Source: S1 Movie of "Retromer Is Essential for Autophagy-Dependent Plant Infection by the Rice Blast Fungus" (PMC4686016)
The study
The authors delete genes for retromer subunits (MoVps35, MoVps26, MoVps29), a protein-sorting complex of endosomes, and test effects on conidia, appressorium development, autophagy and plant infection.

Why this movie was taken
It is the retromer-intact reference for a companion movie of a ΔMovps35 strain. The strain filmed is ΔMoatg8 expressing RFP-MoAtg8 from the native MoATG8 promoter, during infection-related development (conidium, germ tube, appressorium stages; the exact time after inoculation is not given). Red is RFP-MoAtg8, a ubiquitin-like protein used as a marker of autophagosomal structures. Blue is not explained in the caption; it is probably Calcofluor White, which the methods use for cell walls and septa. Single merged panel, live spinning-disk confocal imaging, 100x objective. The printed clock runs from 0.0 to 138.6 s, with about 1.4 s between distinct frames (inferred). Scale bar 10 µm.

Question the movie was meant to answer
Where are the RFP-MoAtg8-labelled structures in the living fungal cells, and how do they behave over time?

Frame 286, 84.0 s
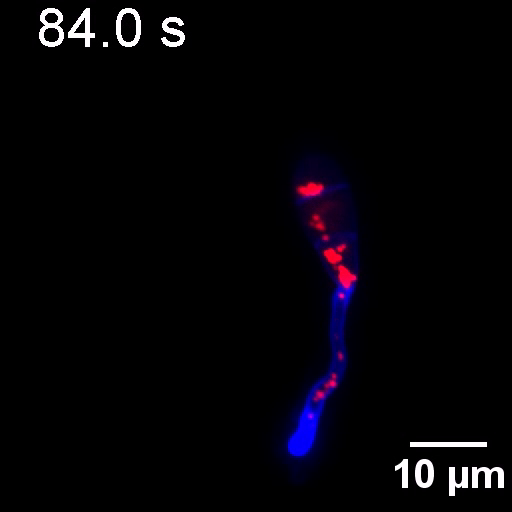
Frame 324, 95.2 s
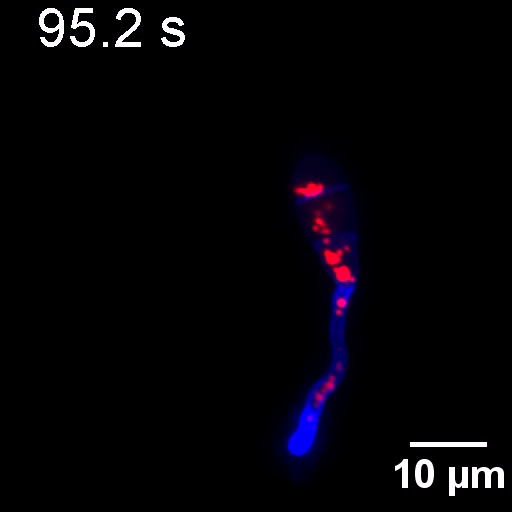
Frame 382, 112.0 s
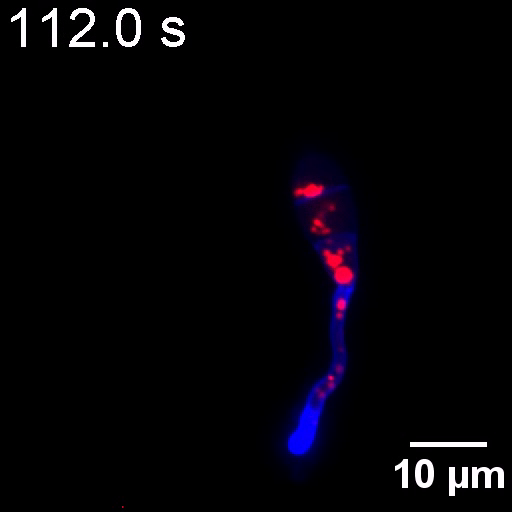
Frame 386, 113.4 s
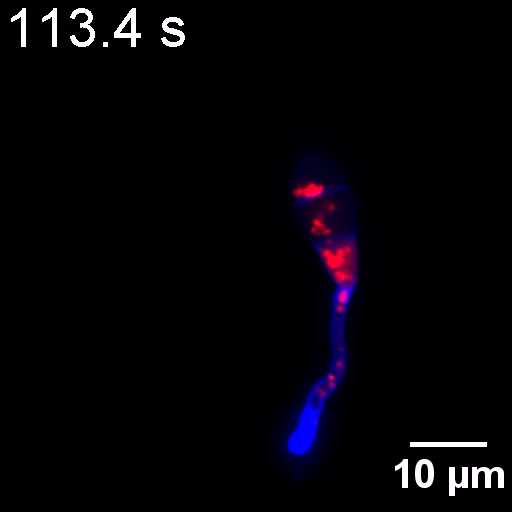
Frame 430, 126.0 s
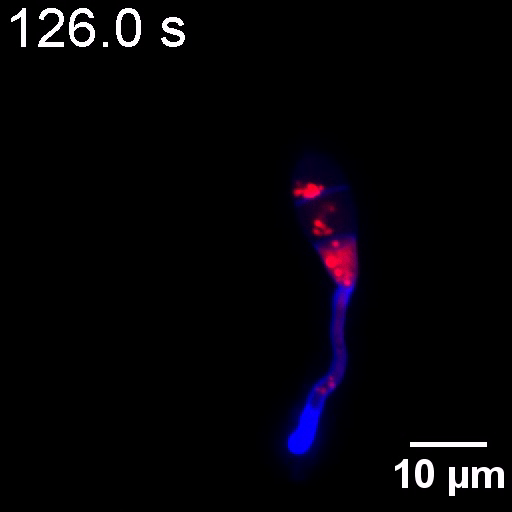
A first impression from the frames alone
Compartments round up into smooth bodies before they burst. Seen: the two tube bodies gather, become round and dim together between 103.6 and 105.0 s. The spore cell's irregular lower lobe becomes a smooth sphere by about 110 s and is lost between 112.0 and 113.4 s as diffuse signal fills the cell. The irregular upper mass outlives it, and the lobed end-cell body and the middle cell's cluster never round up and survive. Established: a closed membrane becomes spherical as its volume rises relative to its area, before lysis. Inference: osmotic swelling to a tension limit fits better than enzymatic membrane digestion, and rounding may predict rupture. Saturation may exaggerate roundness, and fusion could also enlarge the sphere.

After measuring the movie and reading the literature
Vacuole-like body rounds up, then breaks open
In one rice blast spore cell, one irregular Atg8-filled body became a smooth ball without measurably growing and then spilled into the cell, but only one of the six bodies seen to release or dim clearly rounded up first, so the idea that bodies swell until they burst is not supported.

What is missing comes first: no viability dye, membrane marker, dark control or osmotic test exists here, so every cause below is inferred.

The three-celled spore's lowest cell is continuous with the germ tube and holds bright RFP-MoAtg8 bodies, probably vacuoles or autolysosomes. Its lower lobe really does round up: aspect ratio 0.55 at 82.6 s, 0.90 at 112.0 s, with the last two circularities above all values before 103.6 s. Clipping does not explain it. The lobe is then lost within one 1.4 s step as red fills the cell. The two tube bodies do dim together at 105.0 s, but one is still elongated, the other was round already, and both persist dimly.

As a rule, rounding before release fails: it is clear in 1 of 6 releasing or dimming bodies. The neck body becomes less round before it is lost. In the ΔMovps35 movie the middle body does not change shape first, the lower body is mixed (circularity up, aspect ratio down), and a round end-cell body persists.

Swelling is not supported. The lobe's projected area is flat while it rounds (4.84 to 4.85 µm²). Its earlier 20% regrowth follows a split and may be fusion; a nub merges in just before full rounding. The S2 lower body shrinks by about 30% before release. These are 2D, clipped data, so a small volume rise remains possible.

One clue had been missed. Blue inside the conidial part of the tube-bearing cell is flat until about 80 s, steps up at 91-92 s and climbs by over 70% by the end; neighbouring cells show little change. Across both movies blue rises before release in 2 of 3 releasing cells and not comparably in 3 of 3 others. Evidence against reading this as cell-boundary failure: in the S2 middle cell it rises only with release, in the S1 tube lumen it rises after the tube bodies dim, the septa brighten too, and the tip recession may be drift. I still favour a cell failing during imaging, at about 45%, with light or dye damage as an untested trigger.

The paper uses the movie for fusion and dissociation of autophagosomes; the passages read mention neither release nor rounding. Fig 5B appears to show the same cells earlier, and S6 Fig shows round bodies as a normal later state. S10 Fig was not opened. The nearest paper opened, on dye-induced vacuole permeabilisation in yeast, shows that the kind of event is known. What remains new is one spore cell's seconds-scale record, and a caution about the late frames of S1 and S2.

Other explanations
1. Fusion and relaxation to a sphere, rupture independent (about 20%). For: nub absorbed at 105-106.4 s before full rounding; S2 coalescence at 52.8-60.8 s gives a smooth body that then lasts about 78 s. Against: close timing of rounding and burst in the S1 lobe.
2. Osmotic swelling to a tension limit (about 15%). Tests needed: volume and membrane tension, not available; the projected-area test came out against it. For: roundness peaks in the last two frames; +20% area at 92.4-103.6 s; the S2 middle body spreads during, not before, release. Against: area flat 103.6-112.0 s; S2 lower body shrinks; S1 neck body elongates; S2 round end-cell body persists. A small volume rise at constant projection is not excluded.
3. Programmed vacuolar breakdown (about 10%). For: regulated conidial death is known. Against: conidial bodies are bright at 4-8 h in S6 Fig, later than this germ-tube stage.
4. Focus or display artefact (about 5% for the burst, higher for the blue rise). Against: sharpness and registration steady at 105.0 and 113.4 s; small offset at 114.8 s; red fills one compartment and stays.
5. Atg8 deconjugation or retrieval (about 5%): possible for partial tube dimming, poor fit to one-frame loss of the lobe.

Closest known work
Nearest opened: PMC8623074 (passages): dye-induced yeast vacuole membrane permeabilisation with Pep4p moving to cytosol. Same: vacuole contents reach cytosol in a dye-exposed fungus. Differs: yeast, chemical dose, no shape sequence in the passages read. Left as new: only the seconds-scale record in one blast spore cell.
PMC4686016 (source, passages): same movie; fusion and dissociation, not release.
PMC12089313 (passages): review of M. oryzae conidial death; proposes autophagy and ferroptosis, with plasma membrane destabilisation, osmotic swelling and rupture. Differs: hours-long; no vacuole burst found in passages read.
PMC12591164 (passages): retromer and vacuolar proteases in M. oryzae; no vacuole rupture found.
PMC5128010, PMC3466136, PMC12871838: abstracts only; vacuole rupture in plant cell death, mechanical lysosome rupture.

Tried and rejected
First lobe segmentation: wrong seeds, rejected. Clipping as sole cause of rounding: rejected by threshold-240 series. Red bleed as cause of blue rise in S1: rejected, red triples while blue moves about 2-3 units. Refocus or drift at 105.0 or 113.4 s: rejected. Whole-field blue change: rejected for middle and end cells, but septal brightening leaves slow local focus change open. Tube-cell width change: none seen (41.2 to 40.6 px). Released amount: not measurable, lobe is clipped; displayed sum rises 167k to 215k at burst. My first draft called the S2 lower body simply 'no rounder' and gave blue as preceding tube release; both were too strong and are narrowed here. Searches for phototoxic vacuole rupture, rounding before lysosome rupture and fungal vacuole lysis found no direct match.

